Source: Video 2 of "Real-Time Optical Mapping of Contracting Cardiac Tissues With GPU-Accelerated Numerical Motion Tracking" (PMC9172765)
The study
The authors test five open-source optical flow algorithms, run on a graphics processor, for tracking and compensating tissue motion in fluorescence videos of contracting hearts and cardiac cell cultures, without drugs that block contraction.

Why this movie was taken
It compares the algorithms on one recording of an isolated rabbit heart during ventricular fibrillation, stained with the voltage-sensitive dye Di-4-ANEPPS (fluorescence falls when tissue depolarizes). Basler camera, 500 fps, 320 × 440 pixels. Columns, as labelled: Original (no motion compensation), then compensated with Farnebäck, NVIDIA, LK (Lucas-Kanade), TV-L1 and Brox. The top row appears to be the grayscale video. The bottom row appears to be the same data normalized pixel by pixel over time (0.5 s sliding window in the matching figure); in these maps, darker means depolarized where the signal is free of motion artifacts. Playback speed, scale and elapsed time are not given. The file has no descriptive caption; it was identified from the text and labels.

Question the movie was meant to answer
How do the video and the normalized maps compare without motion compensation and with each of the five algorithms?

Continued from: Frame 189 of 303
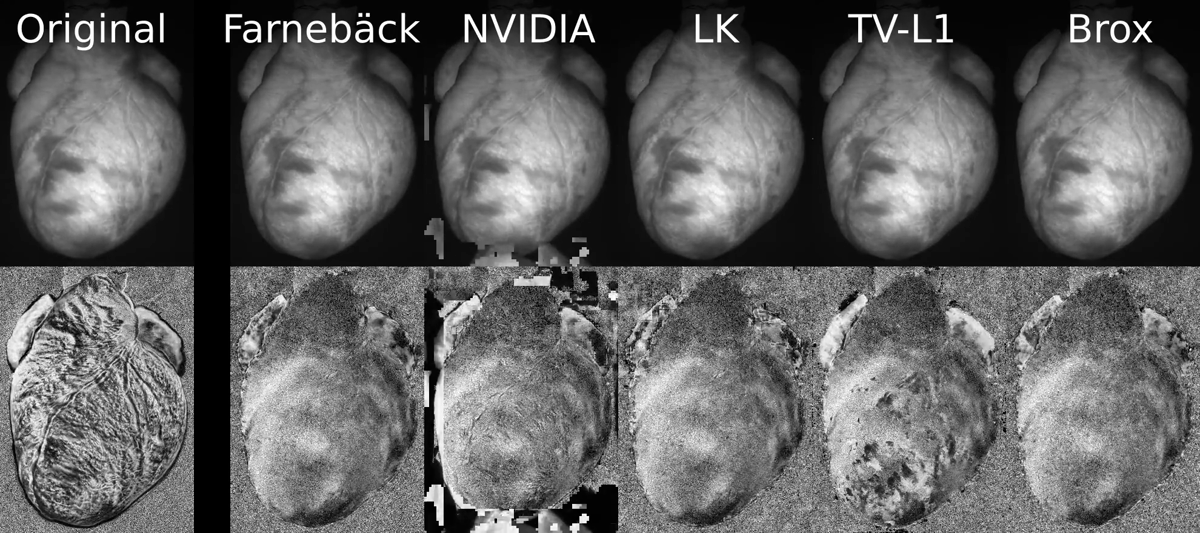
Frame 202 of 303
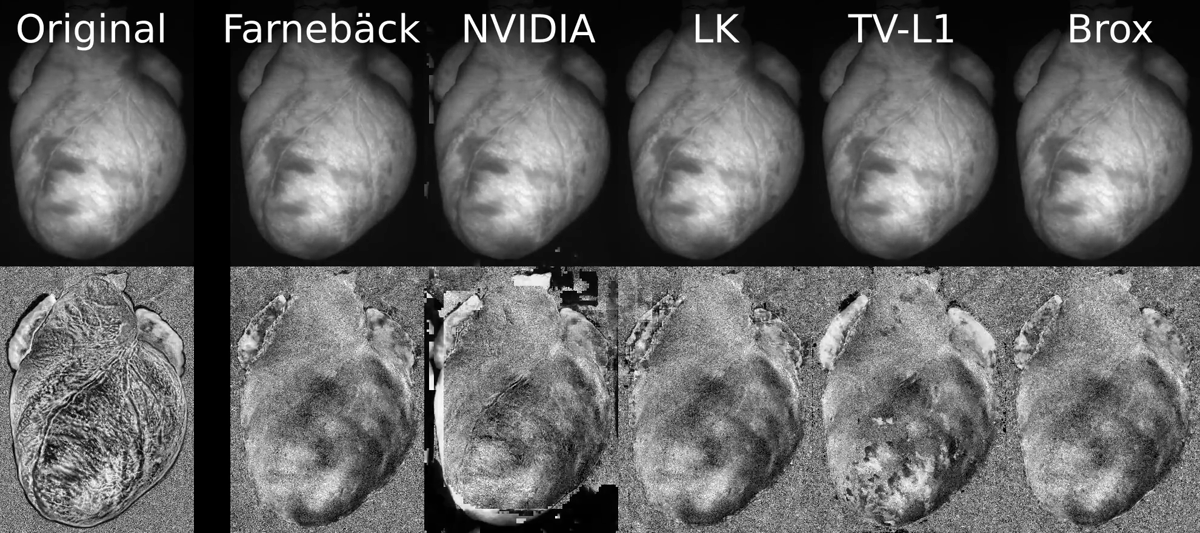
The ventricles end their near-complete recovery with a new depolarization that starts beside the oblique coronary vessel and spreads across the mid-ventricle. In the Farnebäck, NVIDIA, LK and Brox maps, a small area of pale muscle there dims at about frames 193 to 194. A slanting dark patch then extends to the upper mid-ventricle by about 196 to 198, with a smaller island toward the apex. Only near 202 does sharp darkening reach muscle beside the late-recovering lateral wall, where the islands partly merge, while an apical patch stays pale.

The first site lies inside recovered muscle with no front visibly reaching it, so the wave probably surfaces from deeper in the wall, where an unseen circuit could persist. Spread from the late-recovering lateral wall is less likely, because muscle on that side is excited last. The surface quiet was therefore a pause, not the end of fibrillation.

The outflow region brightens as the ventricle darkens, still trailing the ventricle's own earlier brightening by about 10 frames, which again favours motion-related illumination.

TV-L1 captures the upper island but fragments apically; NVIDIA gains streaks along a vessel, probably residual motion. Uncompensated streaks still hide the islands.

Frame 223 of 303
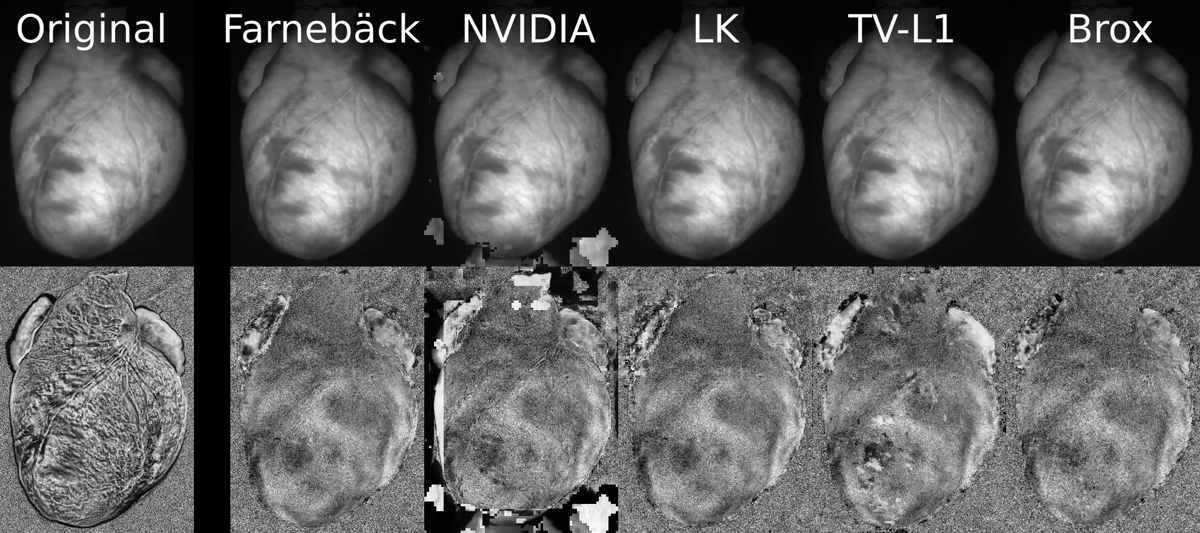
The islands fuse into one depolarized territory, which then shifts toward the base as the muscle behind it repolarizes. In the Farnebäck, NVIDIA, LK and Brox maps, darkness quickly fills the mid-ventricle and much of the apical region, deepest along the late-recovering lateral wall. An arched band then darkens below the base while apical muscle and the outer lateral wall lighten. Gap-junction current probably carried excitation baseward, and muscle beside the late lateral wall was excitable again and did not block this wave.

Recovery is slower and uneven. A mid-ventricular island stays grey inside a paler ring, probably from later activation or longer action potentials. By the end, a new dark patch grows in recovered muscle toward the apex, with no front visibly reaching it, so a wave surfacing from deeper muscle or a hidden return path both fit.

The outflow region darkens as the arch fades, about 10 frames after the ventricle was darkest. A baseward wave could explain darkening of the adjacent ventricular base, but the smooth outflow change fits shading that follows contraction.

TV-L1 now follows the upper ventricle better, fragmenting mainly toward the apex; uncompensated streaks hide the sequence.

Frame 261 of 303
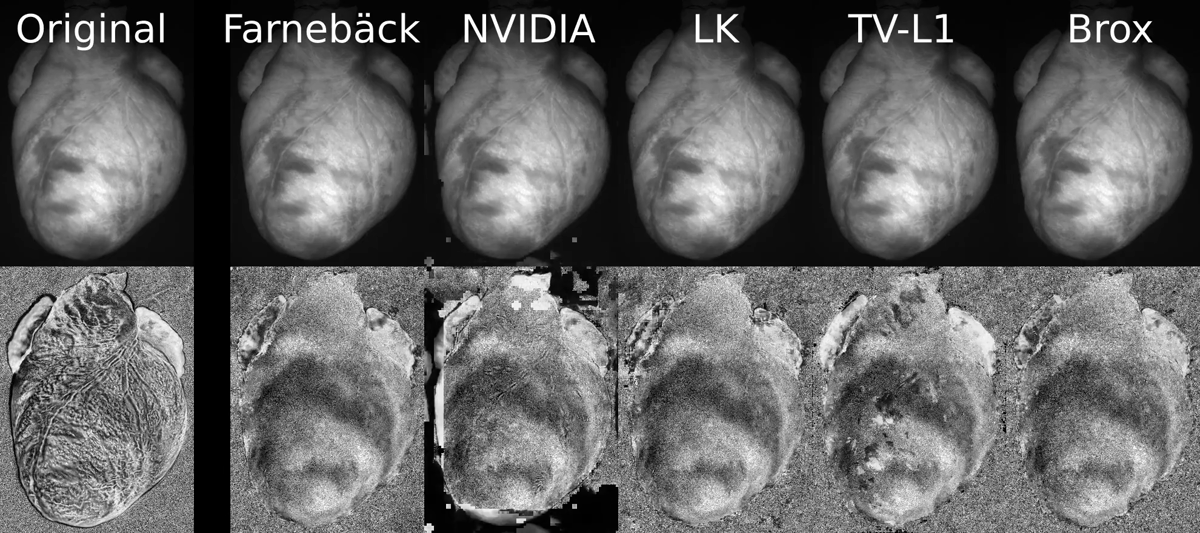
The ventricles complete one depolarization, largely repolarize, then launch another from the edge of a lateral wall. In the Farnebäck, NVIDIA, LK and Brox maps, darkness first grows beside the oblique coronary vessel near frame 224 and reaches upper mid-ventricular muscle by about 228. It then spreads diffusely along the adjacent wall and apically, while the opposite wall stays paler. As the surface recovers, a dark spot appears at the outer edge of that paler wall at frames 247 to 248, and a second just inside it a frame later. They become an oblique band that reaches muscle near the vessel within about four frames, merges with the still-dark wall beyond it and forms a broad arch below a pale base.

The wall where the spot appears recovered early, so its sodium channels were probably available. Because the outer edge darkens first, the wave probably arrived from the unseen side of the heart, although surfacing within the wall remains possible. The arch resembles earlier ones, suggesting that recovery patterns guide successive waves, but its starting site differs from the earlier ones, so a fixed visible circuit is not supported.

The outflow region stays bright as the ventricle darkens, consistent with its delayed response. TV-L1 now shows the band and arch clearly, with apical fragments; even without compensation the broad arch shows faintly through finer streaks.

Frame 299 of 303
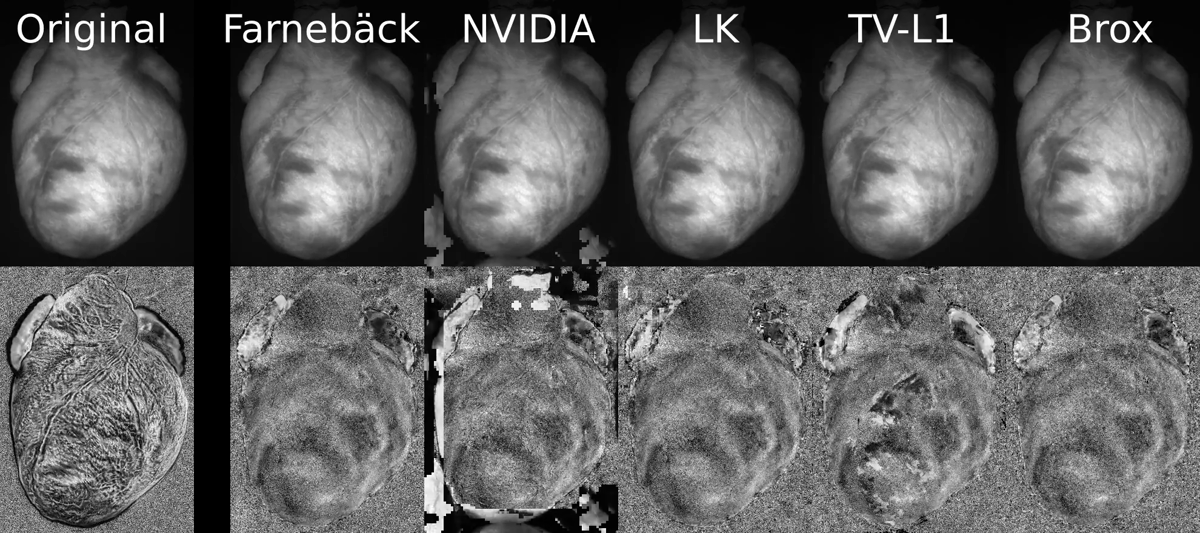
The arch extends down the lateral side on which it began, and activation then turns through the apex to the opposite side. In the Farnebäck, NVIDIA, LK and Brox maps, darkness advances from the arch into the mid-ventricle and lower wall of its side of origin between about frames 262 and 268. Apical muscle on the other side darkens near 272 to 275, then muscle beside the oblique coronary vessel near 277 and the upper mid-ventricle by about 285, beside a recovering centre. This order revives the hint of rotation: the front may turn through the apex into myocytes whose sodium channels have recovered. Muscle below the appendage on the side of origin, however, darkens abruptly at about 281, away from that path, so separate waves from deeper muscle or the unseen side could look similar. No continuous closed path is visible.

Most muscle then fades to mid-grey, but a compact dark patch appears abruptly near frame 298 in the mid-ventricle on the side of origin, where muscle had been brightest and probably most recovered. Fibrillation is therefore probably continuing.

The outflow region darkens late, after the ventricle, as before. One appendage flips to dark even after compensation, so residual atrial motion or true atrial activation both fit. TV-L1 tracks the lateral territories but fragments centrally; uncompensated streaks hide the sequence.

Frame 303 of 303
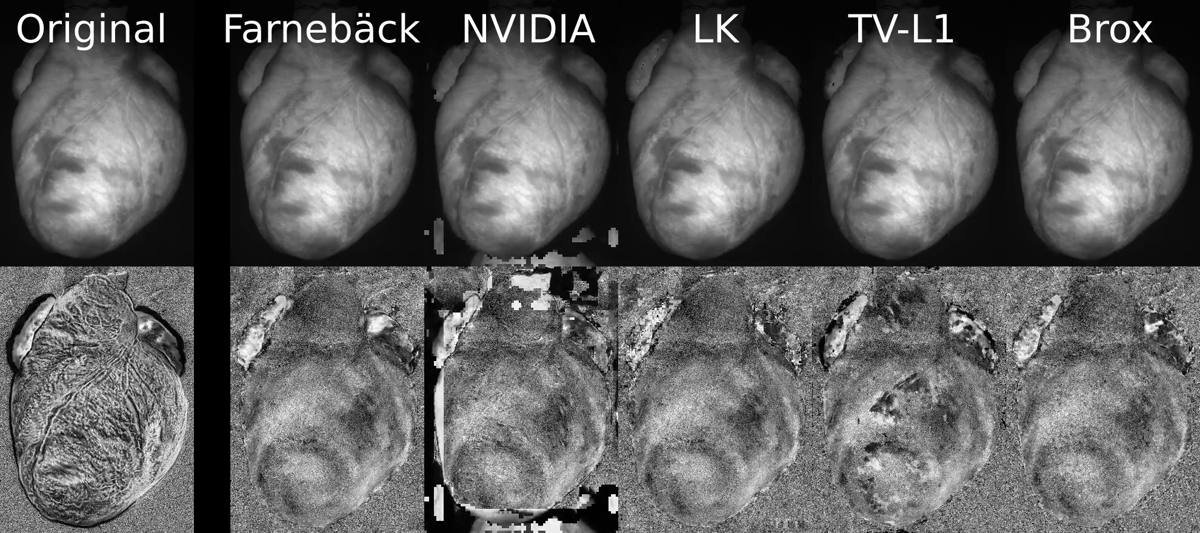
The ventricles end the recording still fibrillating: most muscle keeps repolarizing while excitation persists on one side. In the Farnebäck, NVIDIA, LK and Brox maps, the mid-ventricle beside the oblique coronary vessel brightens steadily, as expected while potassium currents restore its resting potential. The dark patch opposite persists but becomes more diffuse instead of growing into a broad front. Its myocytes may be exciting neighbours only weakly, or a deeper wave may be fading at the surface; the movie stops before either can be tested.

A thin dark band sharpens below the base, and the wall below the adjacent appendage dims slightly. This could begin another basal activation, but motion at that boundary also fits.

Part of that appendage turns bright with Farnebäck and Brox while staying largely dark with NVIDIA and LK, so its compensated signal is dominated by residual motion. The motion itself probably marks an atrial contraction: this appendage also dimmed abruptly near frame 147, about 148 frames before its dimming near 295. That would suit atria beating on their own slower rhythm, although one interval cannot prove it. TV-L1 retains its central and apical fragments, and uncompensated streaks still hide the recovery.

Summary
In this isolated rabbit heart, sodium-channel opening and gap-junction current spread depolarization, and potassium currents restore excitability. In fibrillation, waves probably re-enter muscle that recovers unevenly, so contraction loses coordination. No elapsed time is given, so I use frame numbers.

The ventricles were partly depolarized at frame 1 and recovered while the base dimmed slowly, probably partly from motion (by 14). The mid-ventricle then depolarized abruptly (20–24). An arch formed below the base (50–52) and filled in. A wave crossed the mid-ventricle (79–84) and moved apically, and a hook spread baseward (108–117). The next wave began along one side (135–137), passed below the base and down the opposite wall, and re-excited its starting side near 171: about one ordered turn, the strongest hint of re-entry. Near-complete recovery (189) ended with a new wave beside the oblique coronary vessel (193–194), which spread across and then baseward. Another began beside the vessel (224). A later one entered at the edge of the opposite wall (247–248), formed an arch (261) and turned through the apex (by 285). At frame 303 a diffuse depolarized patch persisted. I saw no lasting rotor: surface pivot points of rotating phase survived about one local cycle at most. In other rabbit hearts and simulations, re-entry lasting more than one turn was also infrequent [PMC4637469].

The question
The movie answers this largely, but by comparison only. Single grayscale frames look nearly alike, apart from NVIDIA's blocks outside the heart and frayed appendages with LK and, slightly, TV-L1 (1 and 159). In motion they differ: the uncompensated surface shifts by up to about 2–3% of the heart's width, and Farnebäck, NVIDIA, LK and Brox remove most of this. Their normalized ventricular maps are almost interchangeable (typical correlation 0.98 or higher); NVIDIA adds margin blocks and some vessel streaks. TV-L1 leaves clear residual motion early and agrees poorly (about 0.4–0.5 before frame 150), then well (0.84–0.92), but keeps fragments. Its improvement coincides with the heart moving about half as much, so it need not be better tracking. Without compensation, motion streaks hide most waves; a broad arch shows through faintly near 261. All five leave doubtful appendages. Agreement excludes errors peculiar to one algorithm but not shared motion-related shading. There is no motion-free reference, and speed cannot be judged.

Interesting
1. Muscle beside the oblique coronary vessel, probably near the septal border, is excited ten times at a nearly constant interval (28.4 ± 1.0 frames, 21 to 277). The opposite mid-ventricle has strong upstrokes only every 44–58 frames or so. If movie frames are consecutive camera frames, the shorter cycle is near 17–18 Hz, within the 15 ± 4 Hz reported for contracting rabbit hearts in fibrillation [PMC7264405]. A hidden fast source with partial block beyond it could explain this, but the site is not always first. Confidence is high in the rhythm and low in its source. Longer recordings, septal electrodes and two-sided mapping would test it.

2. Depolarized islands arise inside recovered muscle with no visible front reaching them (193–194, and again by 223). They could be waves surfacing from intramural circuits, as simulations show over the septum [PMC4637469]. Confidence is moderate. Plunge-needle electrodes or simultaneous endocardial and epicardial mapping would test this.

3. The outflow region, which includes the great-vessel roots, dims and brightens about 10–12 frames after the ventricle and in step with its own movement. Slow dimming of the lateral walls may share this cause. Lighting changes as the wall moves fit best; delayed activation of outflow-tract muscle is possible. Confidence is moderate. Ratiometric imaging, basal electrodes and repeating the recording with contraction blocked would separate these.

